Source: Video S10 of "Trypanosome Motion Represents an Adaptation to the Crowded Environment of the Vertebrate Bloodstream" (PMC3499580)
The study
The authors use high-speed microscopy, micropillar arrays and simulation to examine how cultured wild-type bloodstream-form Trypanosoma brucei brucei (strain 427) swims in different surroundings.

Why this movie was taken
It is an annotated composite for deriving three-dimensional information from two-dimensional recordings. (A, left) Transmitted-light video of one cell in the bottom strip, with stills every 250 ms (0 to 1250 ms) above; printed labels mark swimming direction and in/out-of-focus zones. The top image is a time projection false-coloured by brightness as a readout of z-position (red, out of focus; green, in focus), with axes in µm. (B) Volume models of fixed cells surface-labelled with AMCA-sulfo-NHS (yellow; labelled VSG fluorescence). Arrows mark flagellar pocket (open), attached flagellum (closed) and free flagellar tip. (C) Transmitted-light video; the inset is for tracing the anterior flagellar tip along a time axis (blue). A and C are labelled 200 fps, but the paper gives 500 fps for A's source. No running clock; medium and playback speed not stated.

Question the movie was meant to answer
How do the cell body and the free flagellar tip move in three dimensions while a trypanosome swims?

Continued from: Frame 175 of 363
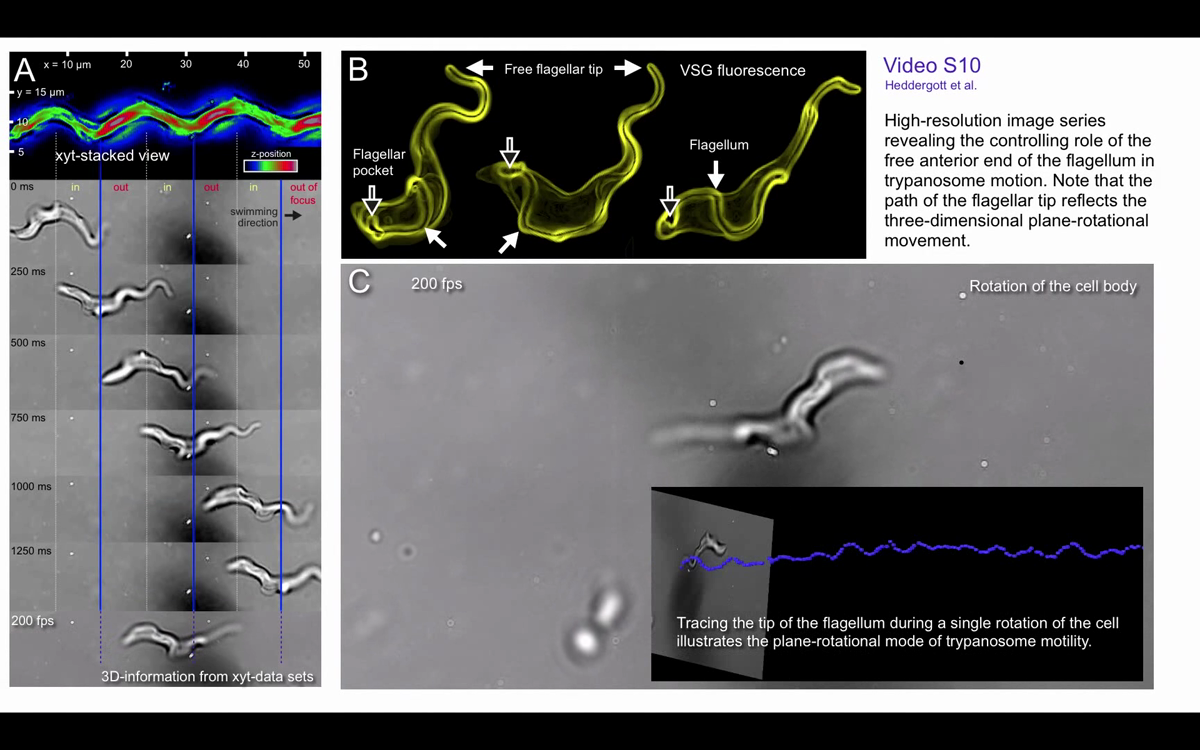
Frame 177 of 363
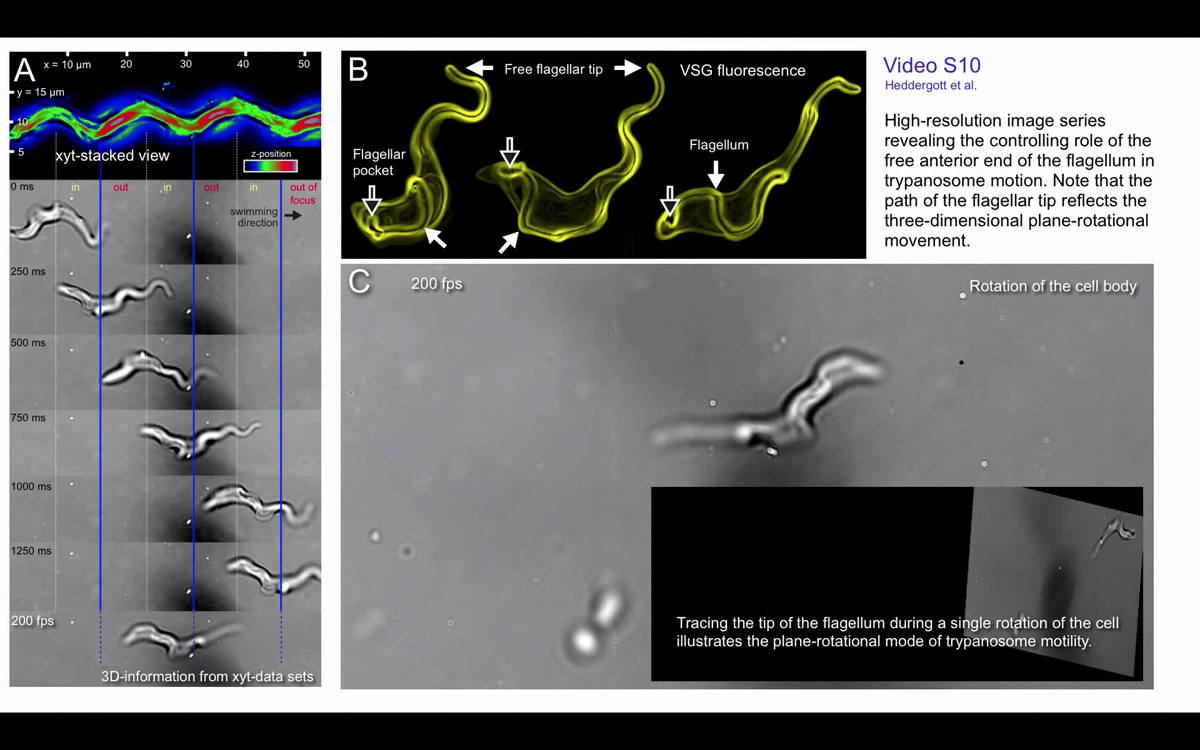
The swimming cell shows no resolvable new beat or roll over this interval. Its free flagellum stays pale and straight, with the bright bead still beside the body, and the body keeps its bend and surface line. This probably reflects a very short interval or repeated video frames, not a pause in the axoneme. The inset returns to its early view with the trace removed, so it is another replay, not a reversal by the cell.

Just before the reset, the completed trace showed the tip making many small, unequal swings on a slower drift. If it covers a single rotation, as labelled, the flagellum beats several times per turn, which supports my earlier estimate of a fraction of a turn per beat. The flatter stretches could be where the wave plane lies along the optical axis, although a weaker beat would leave the same two-dimensional record.

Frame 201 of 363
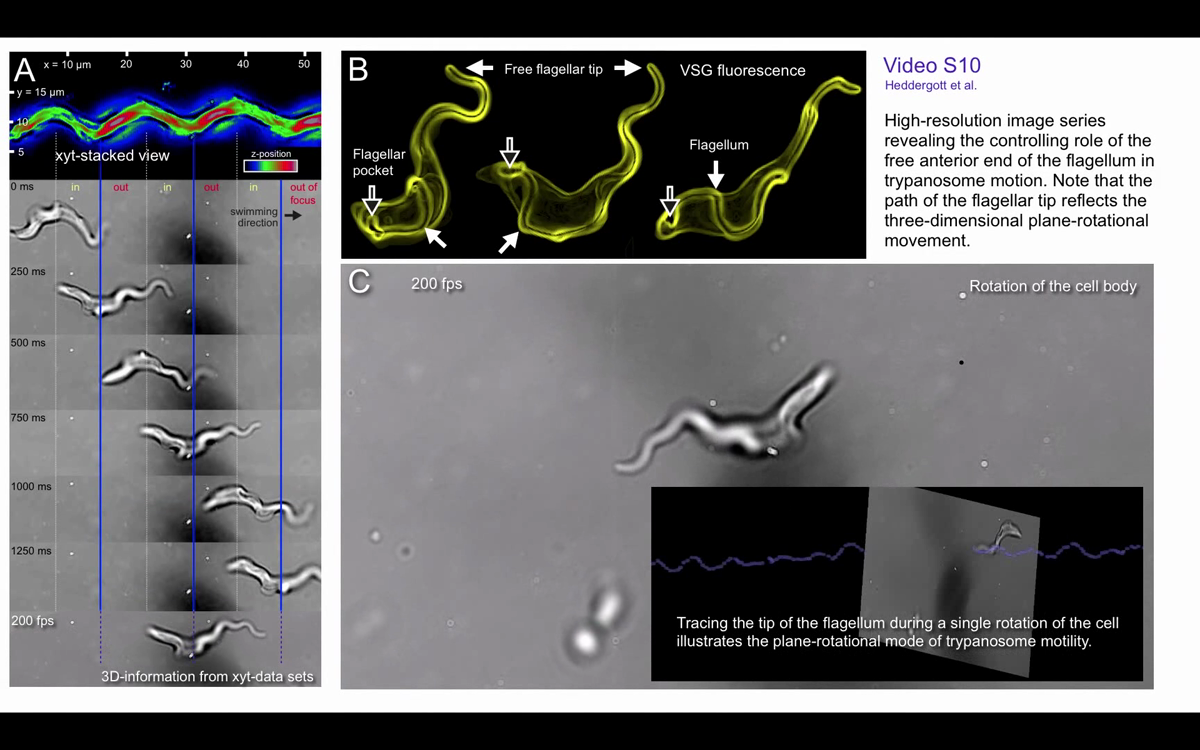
The flagellum's beat swings back across the line of sight, so the pale, straight stretch was again most likely a tilted wave rather than a stalled axoneme. The free part sharpens first, ripples appear along it, and the tip hooks to one side and swings again. By the end there is a deep, in-focus crest ahead of the body.

The posterior end gains more ground than the tip, with the tip curling for part of the time while the body swims on. The posterior arm loses its bend and becomes a straight, narrow rod, as if that bend has run off the rear or turned edge-on. Meanwhile a rounded bulge, probably the attached flagellum, stands out beside the main body bend and changes shape. Together these fit a slow roll, though local twisting is not excluded. The trough-shaped body, rod-like rear arm and returning side-on beat repeat the views of frames 70–90 in the same order, as expected one turn later.

The tip trace again fades in as a whole on both sides of the inset cell.

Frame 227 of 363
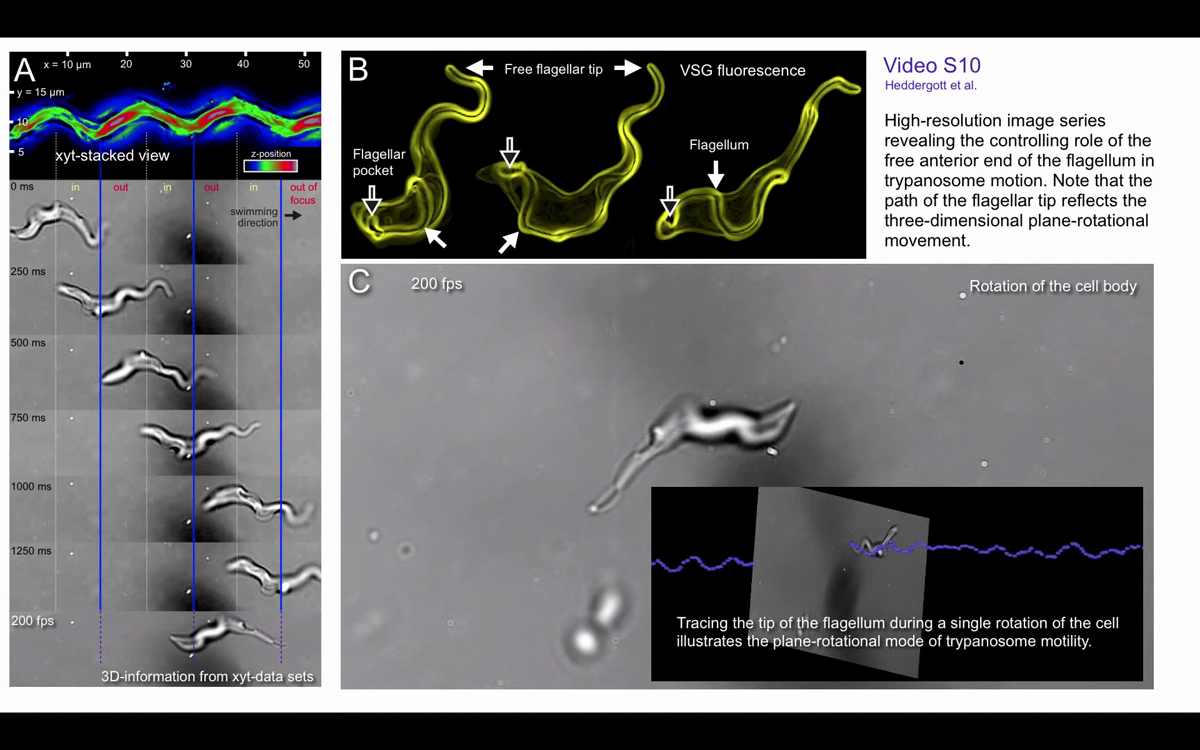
The flagellum completes about two more tip-to-base beats, and its free part then turns nearly straight in projection again. The crest ahead of the body first deepens as the tip hooks, then moves into the front of the body while the tip swings forward and hooks once more. What remains is a dark-edged, beaded stretch that settles into a thin, parallel-sided line. As before, this fits a wave plane tilting toward the optical axis, although real unbending may contribute.

Posterior end and tip gain similar distances, so the beat yields real swimming. The rounded bulge beside the main body bend flattens into a lengthwise line, and the rod-like posterior arm becomes a shorter, broader wedge with two contours. This is probably the attached flagellum rolling from the edge onto the visible face, though twisting remains possible.

The forked rear wedge, zigzag body and thin, beaded tip repeat the view around frame 112. The pale, blurred straight tip seen midway between belongs to the opposite view. Two unlike edge-on views that alternate fit a beat plane seen edge-on twice in each turn of the cell.

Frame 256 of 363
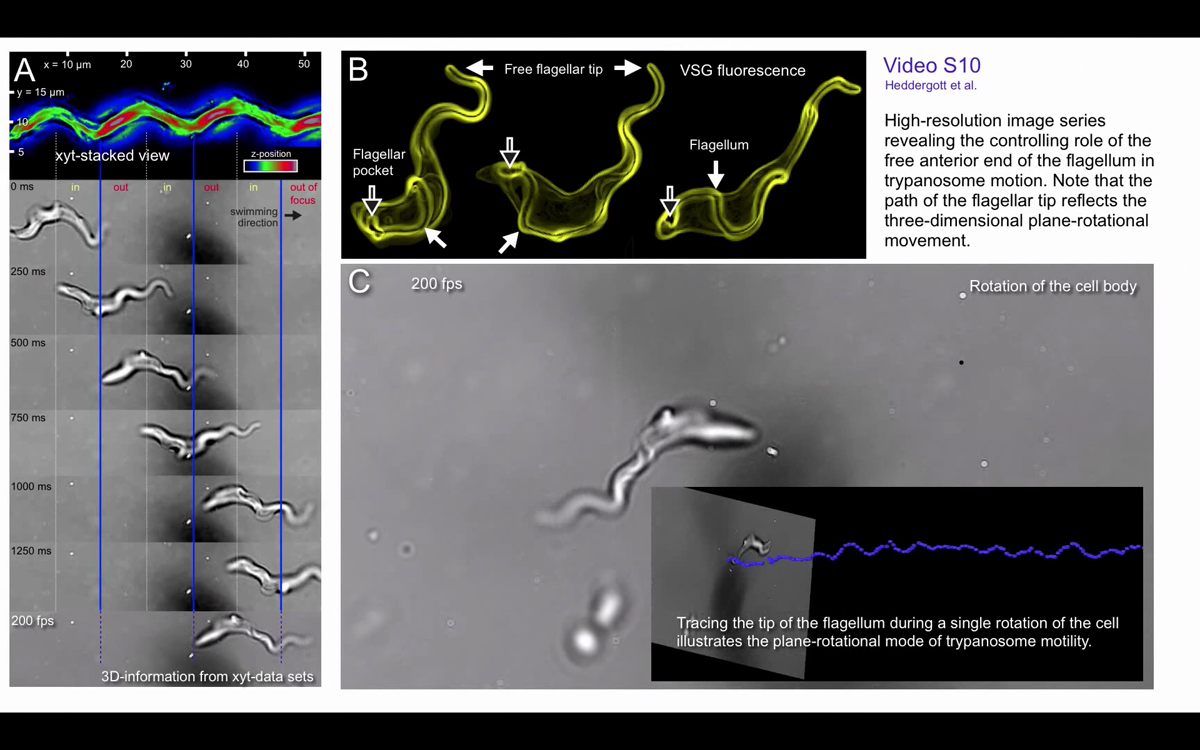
The flagellum's beat turns back across the line of sight, so the thin, straight profile was again most likely a tilted wave, not a stopped one. The tip first hooks and draws back, then reaches forward, and makes roughly two more side-to-side swings. Crests move toward the body as new ones form distally, leaving several bends in series. The tip becomes pale on its outward swings, so it probably still leaves the focal plane.

The posterior end advances and the tip ends further ahead, so the beats produce net swimming. Meanwhile the forked, double-edged posterior gradually becomes a smooth spindle, a slower change that fits rolling by a fraction of a turn.

At the main body bend, a small bump sharpens and changes shape over successive beats. It is probably the attached flagellum, but such rapid change suggests passing waves contribute too, so my earlier reading of bumps mainly as roll markers was too confident. The slower change from fork to spindle is the better marker: it follows the same course as frames 112–150, one cycle earlier. That is strong evidence for repeated turning, though the direction of the turn remains open.

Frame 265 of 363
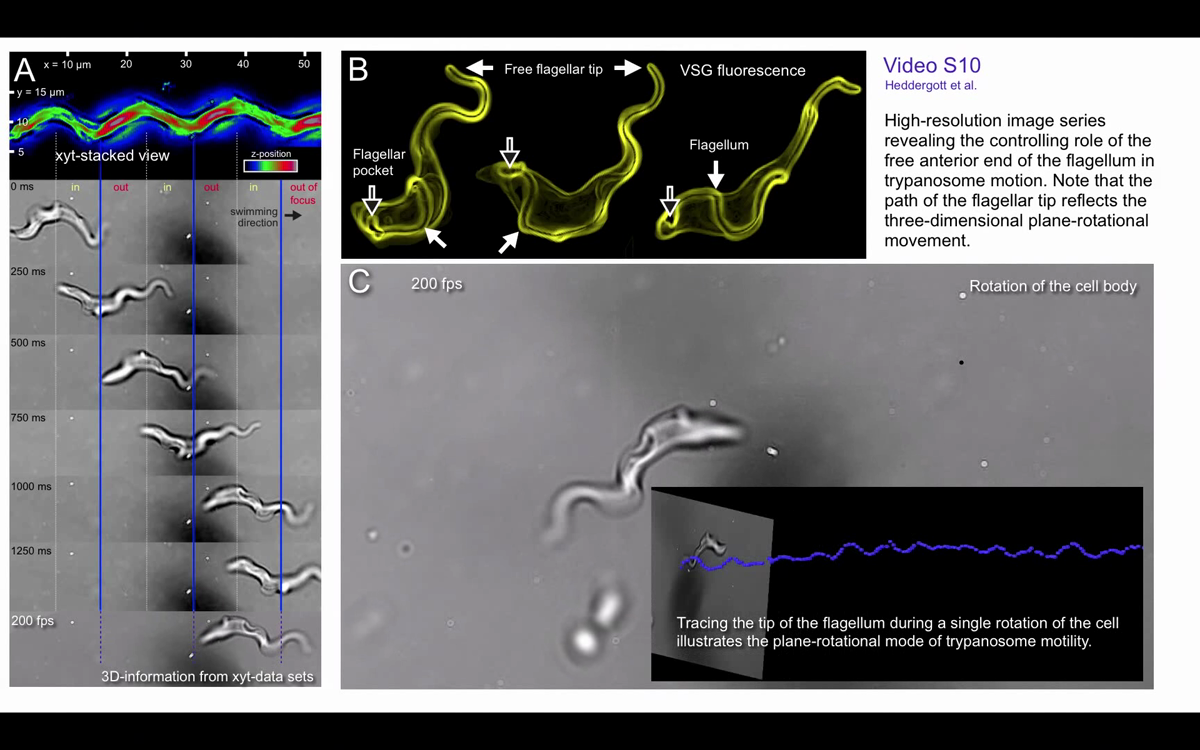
The flagellum starts another tip-to-base beat while its previous bend runs into the front of the body. The free part first flattens from a ripple and the tip hardly shifts. The bend where the flagellum meets the body meanwhile sharpens, then moves rearward. The tip then swings sideways and slightly back, quickly building a deep hook whose crest is sharp while the extreme tip stays blurred. This bend therefore probably lies mostly across the line of sight, with the tip itself still tilted out of focus.

The posterior end advances steadily through both phases, so the tip's retreat is bending rather than backward swimming. Force probably comes from the bends already travelling along the attached flagellum.

The small bump at the main body bend shrinks as a curved line, probably the attached flagellum, becomes clearer across the anterior body. The posterior keeps its spindle profile, so this looks more like local bending than whole-cell rolling, though a slight roll is not excluded.

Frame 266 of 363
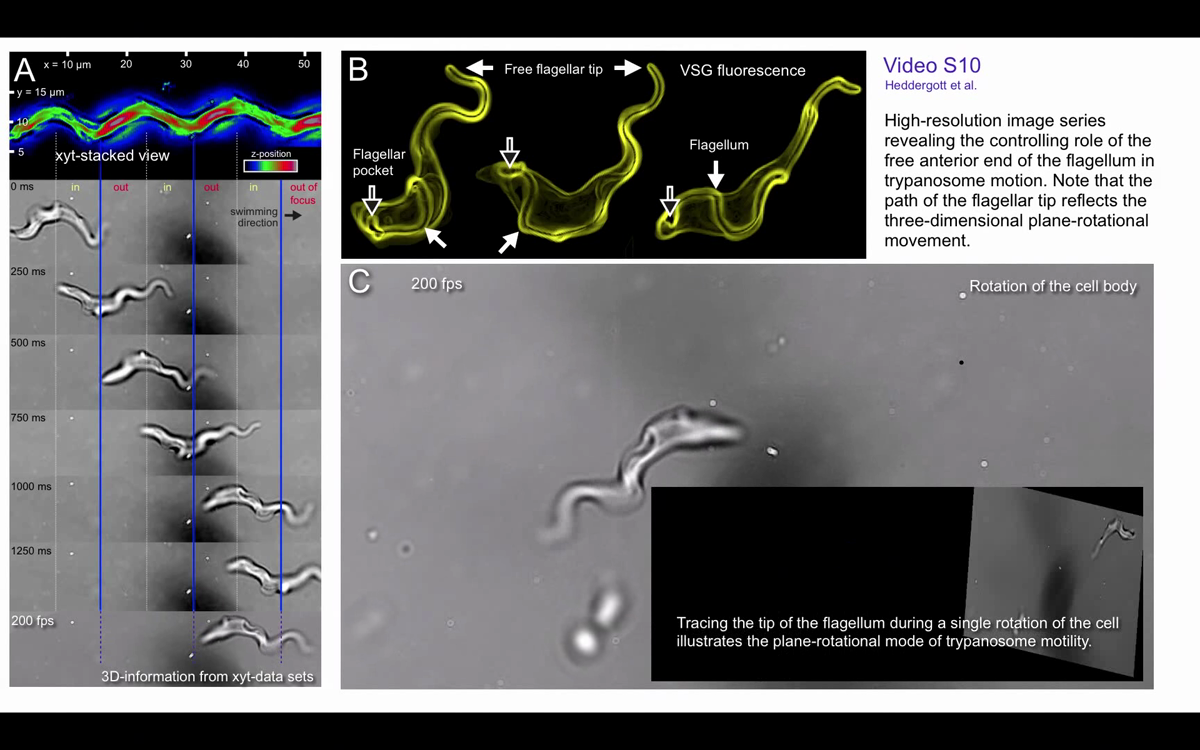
The trypanosome is caught partway through the same beat, which moves on visibly in a single frame. The crest of the distal hook sharpens and shifts slightly toward the body, while the extreme tip turns outward to start the opposite bend. The next half-beat therefore begins at the tip before the previous crest has reached the body, leaving bends of opposite sense in series. The tip itself stays blurred. The posterior end and surface line stay nearly put, so no roll or net swimming can be resolved over so short a time.

The inset restarts at its early view without the trace, another replay rather than a jump by the cell. The completed trace again showed stretches of clear tip swings separated by flatter ones. That pattern fits a beat whose plane slowly rotates relative to the viewer, but this side view alone can't exclude a beat that simply varies in amplitude.

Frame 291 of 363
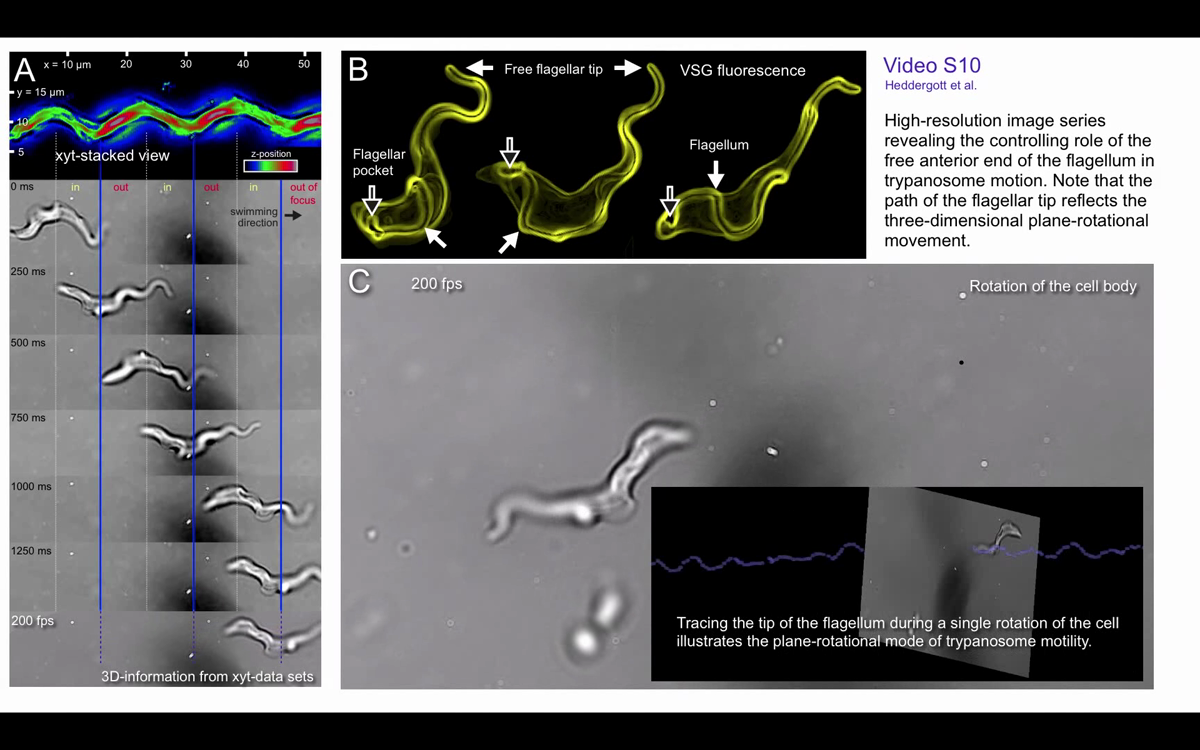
The flagellum completes about two more tip-to-base beats, and its wave again seems to pass through an edge-on view. The deep distal hook opens as the tip swings outward and forward, a second crest follows it, and both run toward the body. The free part then looks almost straight, before the tip hooks sideways again and a bright bead appears near the front of the body. The bead is probably a bend tilted along the optical axis while the newer hook lies across the line of sight. Such a mix fits a beat that is not confined to one fixed plane, though a local twist would look similar.

Posterior end and tip gain similar distances, so the cell is swimming. The main body bend again hardly shifts in the field, and the spindle-like posterior arm shortens toward it, by passing through the bend, tilting, or both.

The pale, straight tip, followed by a bead and a rounded outline at the body bend, repeats frames 164–190 and, before that, frames 54–70. The body has thus shown this view three times, each about 110 frames apart, which strengthens the case for continuing rotation. The direction of rotation still cannot be read.

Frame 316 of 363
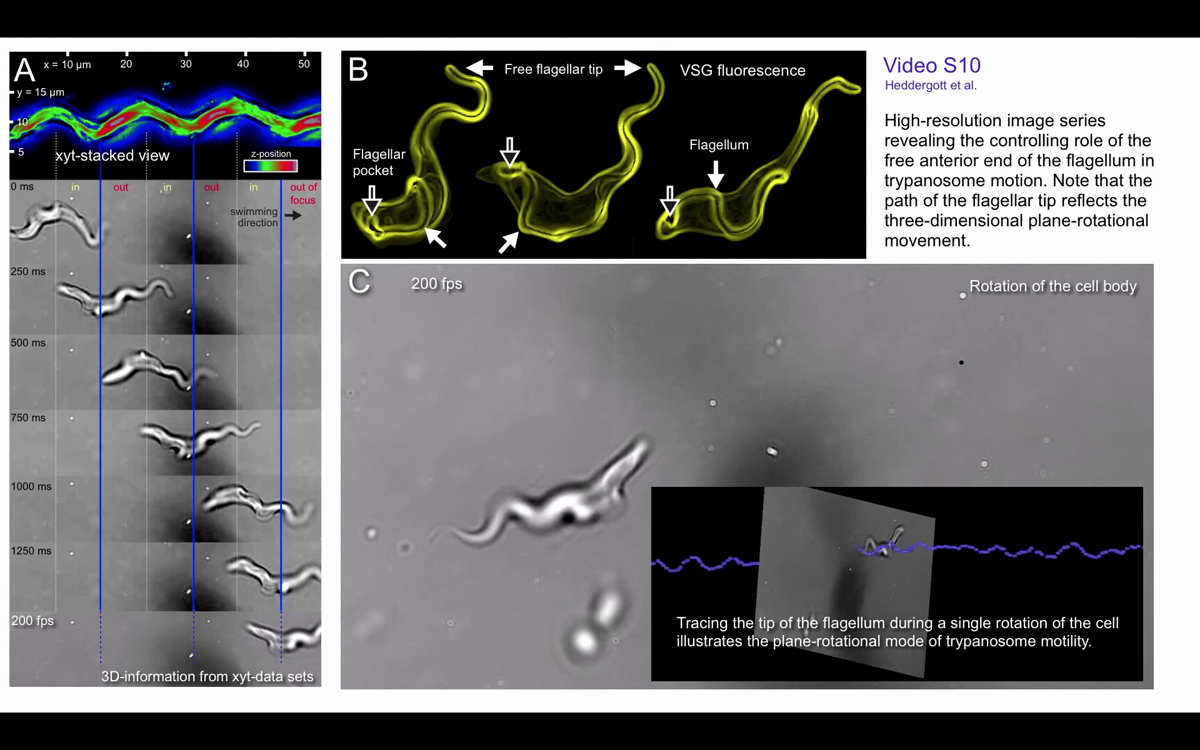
The flagellum's beat turns back across the line of sight, so the nearly straight stretch seen earlier was again probably a tilted wave. The tip makes about two more hook-and-extend swings, and each hook is followed by bends nearer the body. By the end a train of alternating bends runs from the free flagellum into the anterior body. The proximal bends are crisp, but the extreme tip is a thin, pale line, so the tip probably still leaves the focal plane.

The posterior end and tip again gain similar distances, so these waves are propelling the cell. Its rear arm loses its outward kink and becomes straighter and narrower, as if that bend has run off the rear or turned edge-on. A small pointed edge now stands out at the side of the arm's base, possibly the attached flagellum or pocket region coming into profile. Over several swings, this slower change fits a partial roll, though local twisting could contribute and a complete turn is still inferred.

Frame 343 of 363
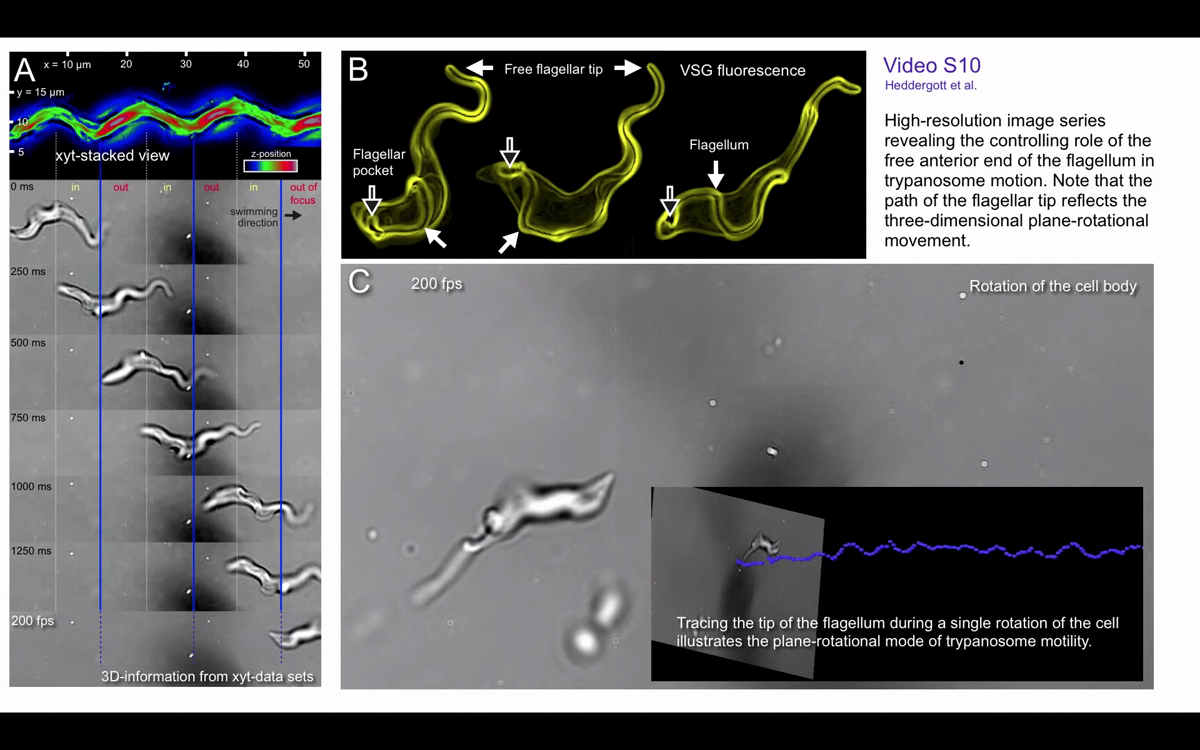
The flagellum completes at least two more tip-to-base bends, then its wave probably tilts toward the optical axis again. The tip first curls into a tight hook, which opens as the distal end swings forward into a shallow S. A bright bead then appears near the tip, and the free part ends up pale and almost straight, with a beaded kink where it meets the front of the body. This is the same order as in the edge-on episodes near frames 112 and 227, so a recurring change of wave plane remains a better explanation than a stalled axoneme, although some real unbending is possible.

The posterior end advances while the tip gains somewhat more, so the cell swims and partly unbends. Its forked, narrow rear arm broadens into a pointed wedge with a double contour, and the side edge I suspected was flagellum or pocket merges into that outline. This wedge now appears for the third time, again about 110 frames after the last. A passing twist would have to recur in the same order each time, so repeated turning of the whole cell is the simpler reading.

